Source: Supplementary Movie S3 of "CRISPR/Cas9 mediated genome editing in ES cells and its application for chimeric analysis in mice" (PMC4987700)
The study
The authors edit genes in mouse embryonic stem cells with CRISPR/Cas9, inject clones mutated on both alleles into wild-type 8-cell ICR embryos, and study the mutant cells directly in the resulting chimeric mice. One target is Dnajb13, which encodes a radial spoke protein of the 9 + 2 axoneme.

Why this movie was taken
It is part of the examination of sperm from chimeras made with Dnajb13 knockout (em2/em2) stem cells. Sperm were collected from the cauda epididymis and incubated in TYH medium for 10 min before motility was observed. This is a single-panel greyscale DIC movie. Stem-cell-derived sperm carry GFP in the acrosome and host ICR sperm do not, but GFP is not visible in DIC; it is shown in a companion fluorescence movie (S4). Both kinds of sperm may therefore be present and cannot be told apart by colour here. Frame interval, duration and scale are not stated.

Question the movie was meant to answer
What do the sperm in this sample look like, and how, if at all, do they move?

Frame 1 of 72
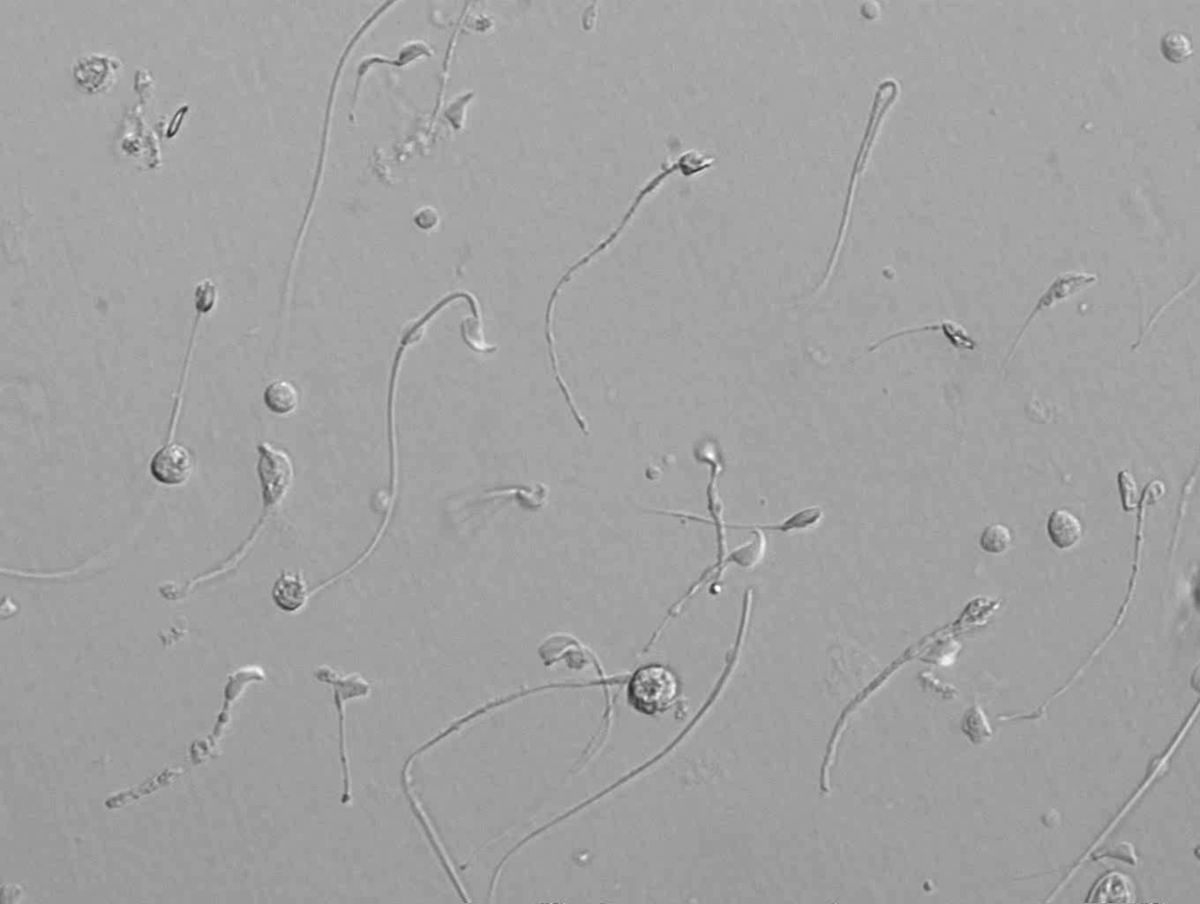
Mouse sperm swim by bending a flagellum built around a 9 + 2 axoneme: dynein arms slide the nine outer doublets past one another, and radial spokes carry control signals from the central pair to those dyneins so that the sliding becomes an ordered wave. DNAJB13 belongs to the spoke, so this sample asks whether germ cells lacking it can build a tail and beat it. DIC alone cannot assign genotype, but the companion GFP movie covers this same field. Its bright acrosomes mark as mutant a hooked-head sperm with a long, sharply bent tail, a crescent-headed sperm in the central cluster and a beaded sperm toward the lower edge. Unlabelled cells stay uncertain: they may be host sperm, or mutant sperm that lost the acrosome.

A normal cauda sperm has a hooked head and a long, smooth tail. Few cells here fit that plan. The labelled hooked-head sperm comes closest: its flagellum can be followed for about eight head lengths, but it is bent near the head and carries swellings that may be retained cytoplasm. The other two labelled cells have beaded tails sharply visible for only three to four head lengths, which points to faulty flagellum assembly in the mutant germ cells. Many unlabelled cells are also lumpy or misshapen. Tails without a clear head, and round bodies that are probably shed germ cells or cytoplasmic remnants, suggest breakage or early release as well.

Most tails are sharply outlined, but one short-tailed cell near the centre, without bright acrosomal GFP, has a faint fan behind its head, perhaps a tail beating during the exposure. One frame cannot establish movement; later frames must test that.

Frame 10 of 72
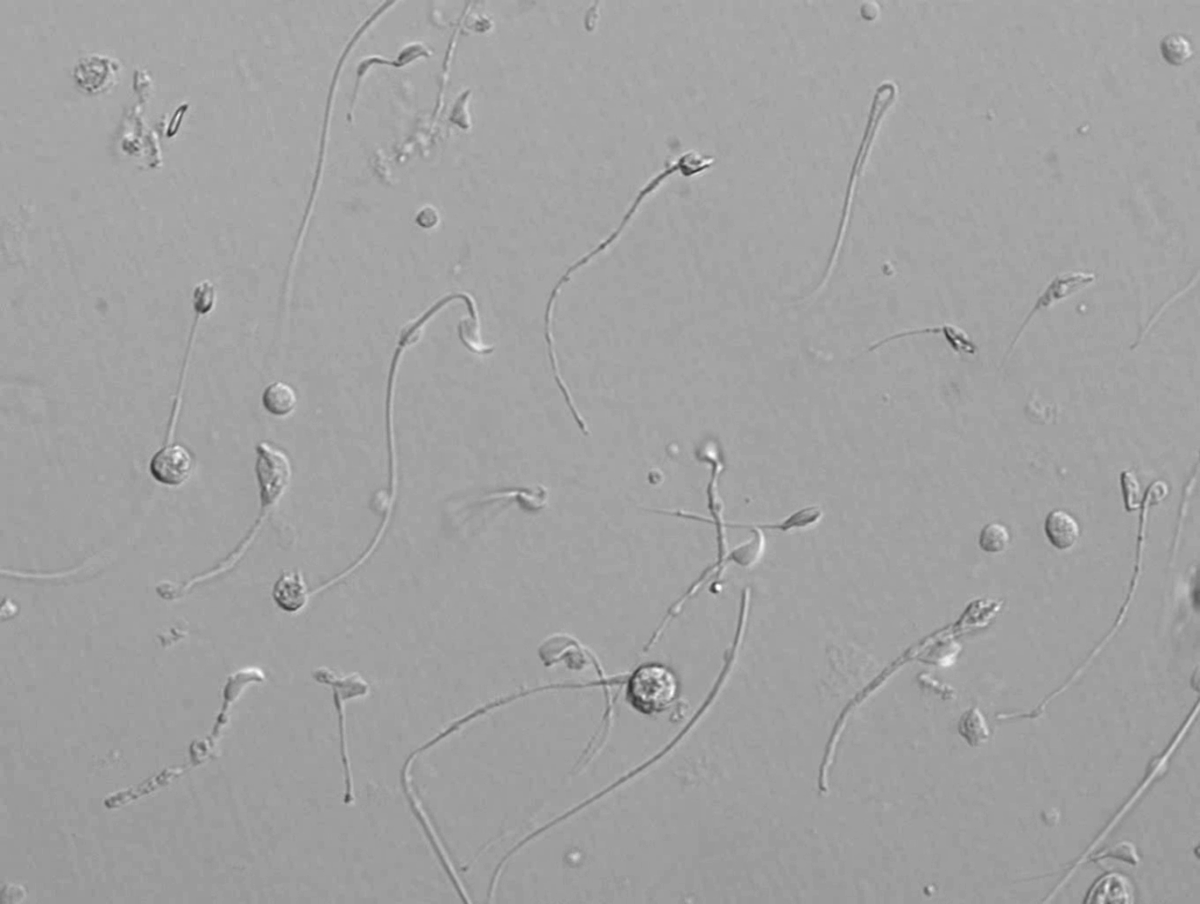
The flagella are not producing propulsive bending. Each long tail keeps its curve through the interval, no cell moves forward, and the sharply bent hooked-head sperm holds the same bend near its head. Live mouse sperm normally beat several times a second, so active tails sampled at successive moments should show different shapes even though the frame interval is unknown. Small particles and round bodies shift slightly, and a loose angular body near the top turns a little, which fits passive drift in fluid. The tails are therefore still although the medium is free to move.

The fan behind the short-tailed central cell keeps nearly the same spread, so my suggestion of beating looks weaker: it is more likely a frayed tail, perhaps separated axonemal or outer dense fibres, although a small twitch cannot be excluded.

The stillness includes the three sperm that acrosomal GFP identifies as mutant, so it fits tails with faulty axonemes, but dead or damaged cells would look the same.

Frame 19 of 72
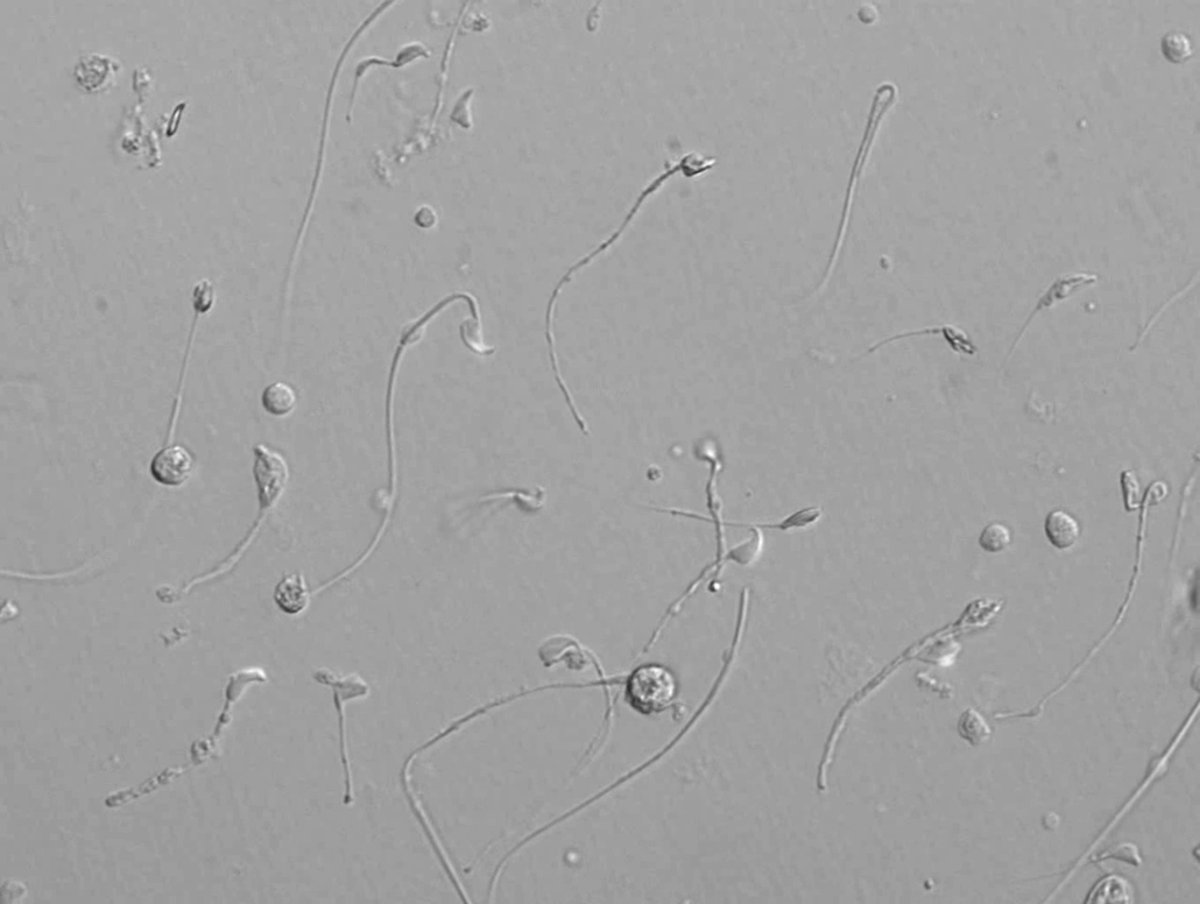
The flagella remain still: no tail starts, passes on or reverses a bend, and no sperm advances. The hooked-head sperm holds its sharp neck bend, and the long tails keep their individual curves at every closely spaced moment, so a steady beat that happens to be sampled at the same phase is unlikely. The fan behind the short-tailed cell also keeps its form, further favouring a frayed or malformed tail over beating. Small loose particles shift only a little, which fits passive drift.

In *Chlamydomonas*, spoke mutants are paralysed although their dyneins can still slide doublets, so losing DNAJB13 could stop the beat by removing control rather than the motor. Here, though, many tails are so short and lumpy that faulty construction is probably a larger part of the problem. No swimming sperm crosses the field, so healthy host sperm are apparently scarce here, but cell death remains an alternative explanation for the stillness.

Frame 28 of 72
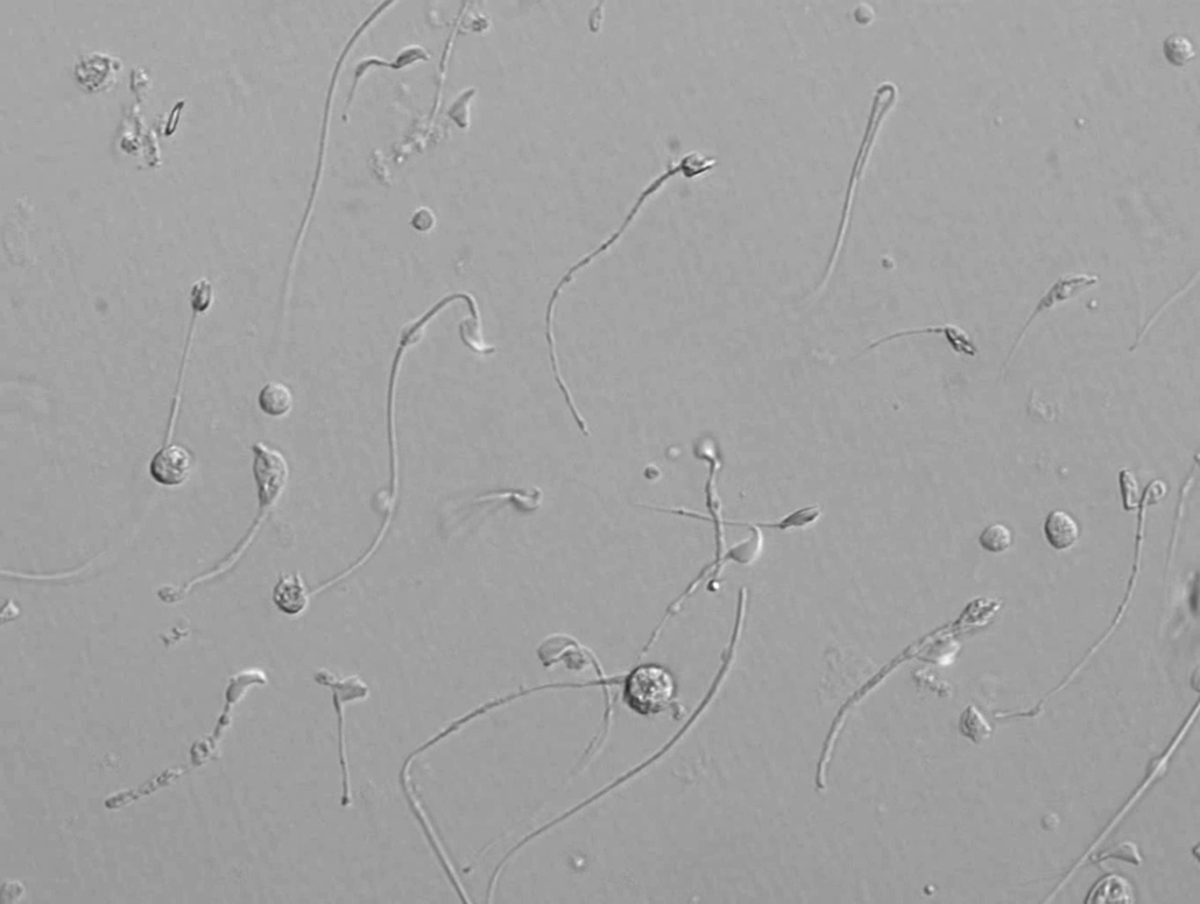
The sperm still show no propulsive beat. The hooked-head sperm keeps its neck bend, and the other long tails keep their curves from base to tip. Loose round bodies shift slightly in different directions, and a small angular body beside one tail tip turns a little, as expected from thermal jostling rather than a shared current. Many sperm stay in place, so they may be stuck to the glass. Adhesion could prevent swimming, but a live sperm held by its head usually still lashes its tail, so sticking alone would not explain such fixed curves.

The short-tailed cell is not held so firmly: its head drifts by less than a tenth of a head length, and the fan travels with it. A constant spread alone does not exclude beating, because a fast stroke blurred over each exposure could leave a steady envelope. The fan, however, is not a smooth envelope: at least three or four separate faint strands keep their angles to the head. That fits a tail splayed into fibres better than one sweeping to and fro.

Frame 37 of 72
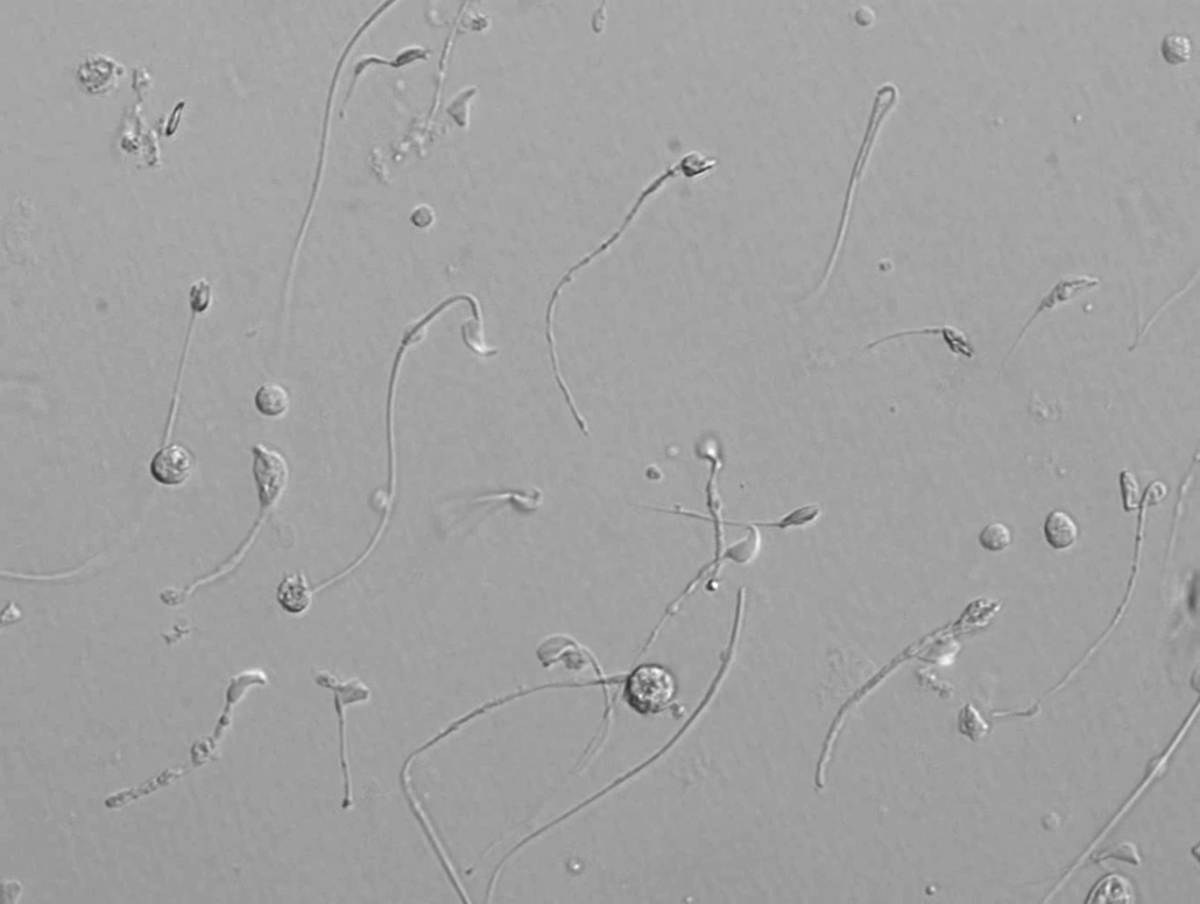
The sperm still make no propulsive stroke. The hooked-head sperm holds its neck bend, although the granular round body at the far end of its tail shifts slightly. The thin free tail of a small, dark-headed sperm also changes position a little, with no bend travelling along it. Such sway is probably thermal jostling of a passive filament; dynein-driven beating would send bends from base toward tip.

One long tail is folded into a tight hairpin and stays folded. In other mouse mutants, sperm angulate or coil when volume control fails (PMC6066314) or fold back where the midpiece meets the principal piece when the annulus is missing (PMC2670831). DNAJB13 itself gathers at the annulus of developing mouse sperm and binds the annulus protein SEPT4 (PMC2670831), so a weak annulus is a reasonable guess, but this tail has no visible head and GFP cannot tell whether it is mutant. The fold is more likely a structural or osmotic defect than a frozen stroke.

The fan behind the short-tailed cell persists, and its separate strands keep their order and almost their angles while the head barely moves. Fraying therefore remains more likely than vibration, although a stroke much faster than the exposure cannot be ruled out.

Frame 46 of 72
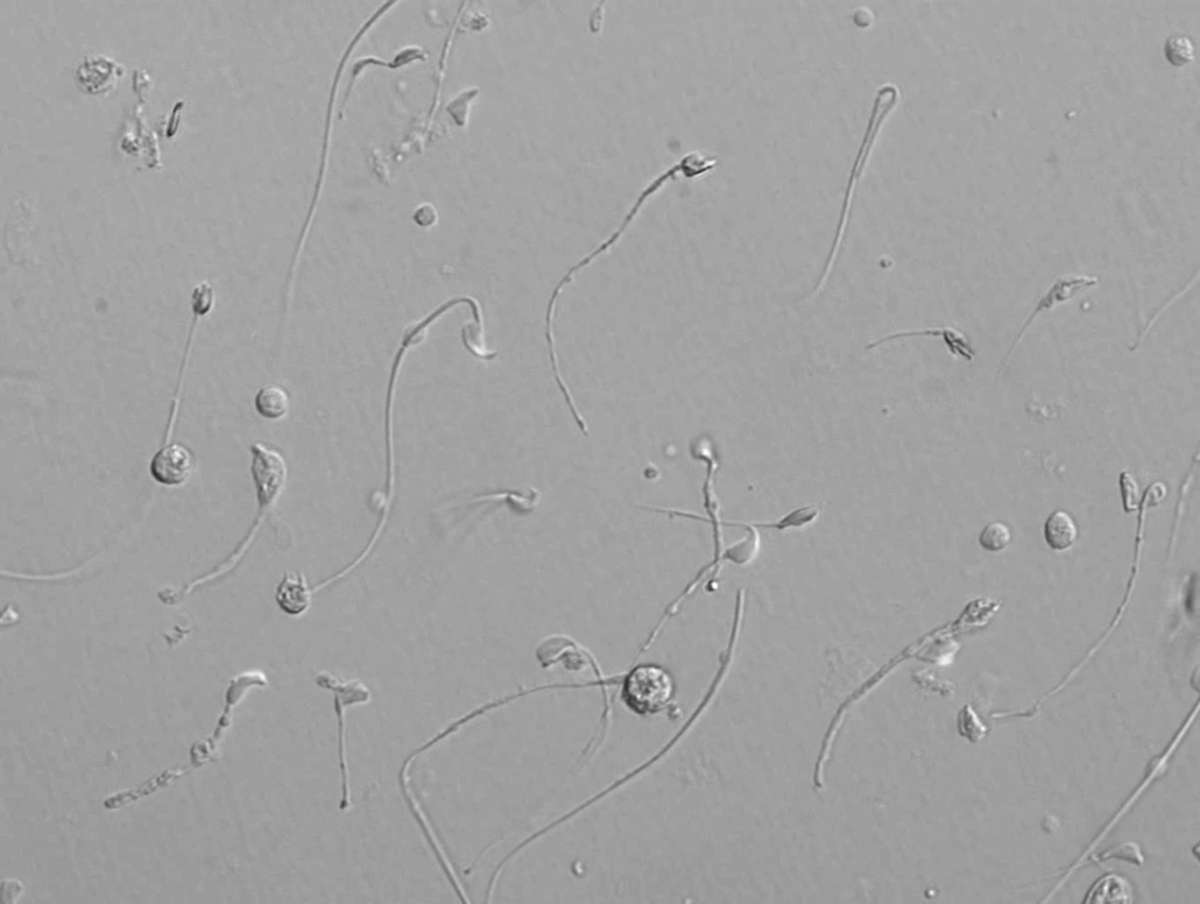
The sperm remain without a propulsive beat, and the small movements now visible look like tethered, passive cells rather than active flagella. The upright beaded sperm in the central cluster tilts slightly: its swollen upper end shifts sideways while its lower end stays where it crosses its neighbours. A small-headed sperm whose tail meets a granular round body likewise sways a little at the head while that body stays put. Pivoting about a held point, without a bend travelling along the tail, is what thermal jostling would do to a partly stuck filament. It also shows that some of these cells are free enough at one end to reveal a beat if they had a strong one.

The hooked-head sperm and the hairpin tail keep their shapes. The short-tailed cell drifts slightly and carries its fan along, with each faint strand still in its place behind the head, as a splayed tail would be. Passive drift of the whole cell does not separate paralysis from death.

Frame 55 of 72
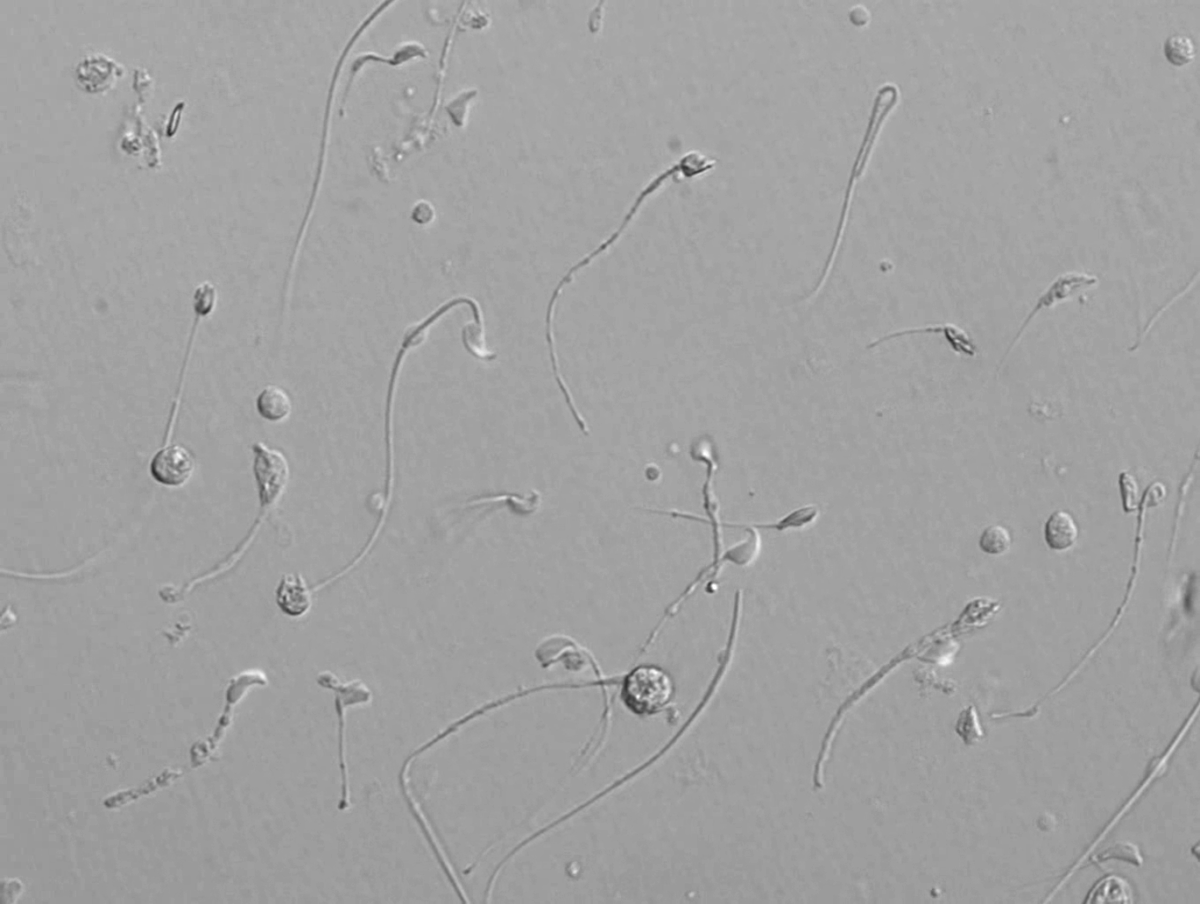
The sperm still generate no propulsive beat, and nearly all the flagella are unchanged: the hooked-head sperm keeps its neck bend, the hairpin stays folded, and the small-headed sperm tethered to a granular body shifts only slightly. Free round bodies also move by small amounts in different directions, as thermal jostling would make them do.

The short-tailed cell is the one whose tail changes shape, but slowly. The lowest faint strand swings a few degrees toward the others, with no reversal and no quick flicker; from one frame to the next the strands change no more than the tails of neighbouring cells. A loose fibre settling or turning in the fluid would do this, whereas dynein-driven beating should reverse. The cell therefore gives no good sign of life, and it lacks the GFP that would mark it as mutant. The still cells could be paralysed, out of ATP or dead.

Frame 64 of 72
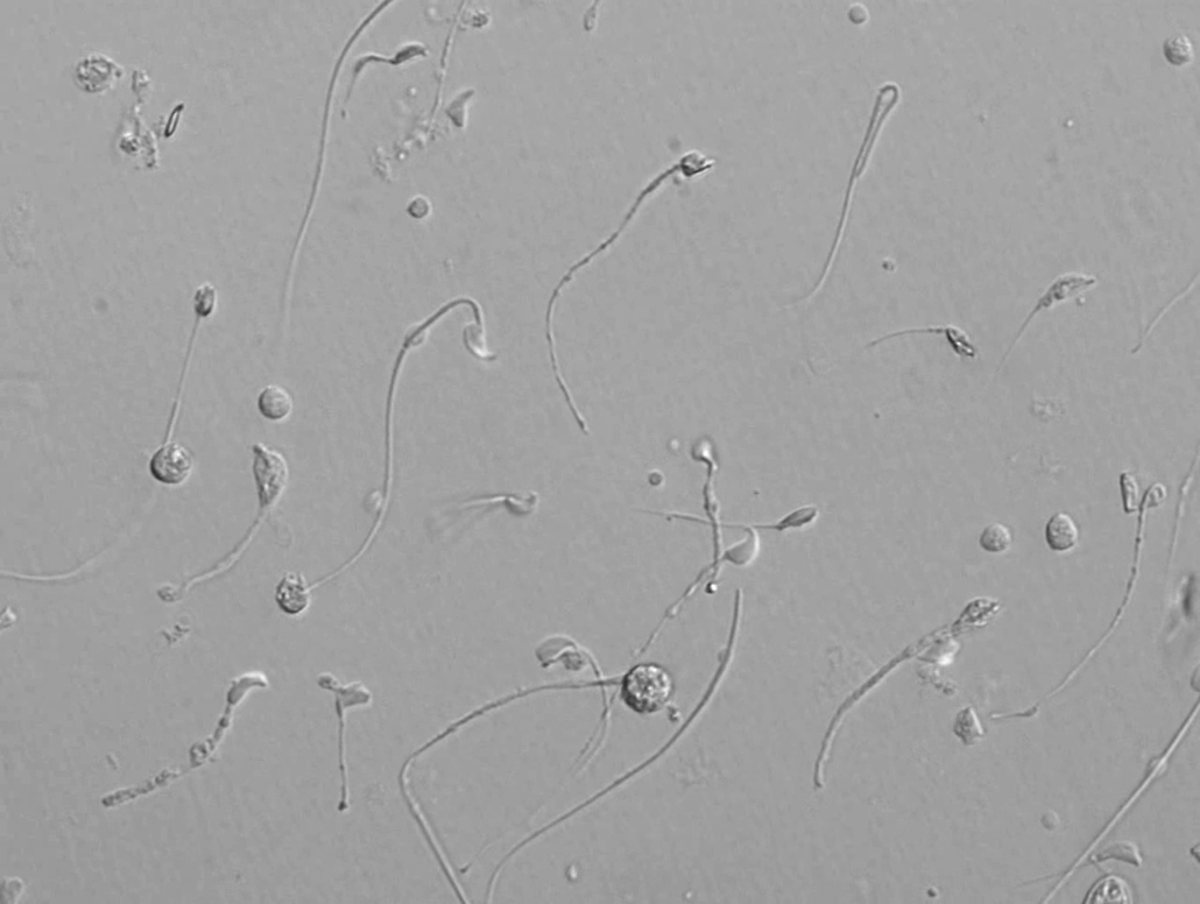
The sperm still make no propulsive stroke, and the short-tailed cell shows slow passive change rather than motor activity. Its head drifts a little further and its faint strands follow as a set; the lowest one closes toward the rest by another few degrees, so the fan narrows slightly instead of sweeping. Strands that stay separate and in order while the whole cell drifts look like fibres of a splayed tail. Rapid beating hidden within each exposure is not strictly excluded, but nothing here calls for working dyneins.

The small-headed sperm seems to have a longer tail than its sharp part suggests: a faint line continues beyond the granular body toward the curved tail nearby, so the body is probably a retained cytoplasmic droplet partway along the flagellum. The hooked-head sperm and the hairpin keep their shapes, so paralysis, energy loss and death remain unresolved for the still cells.

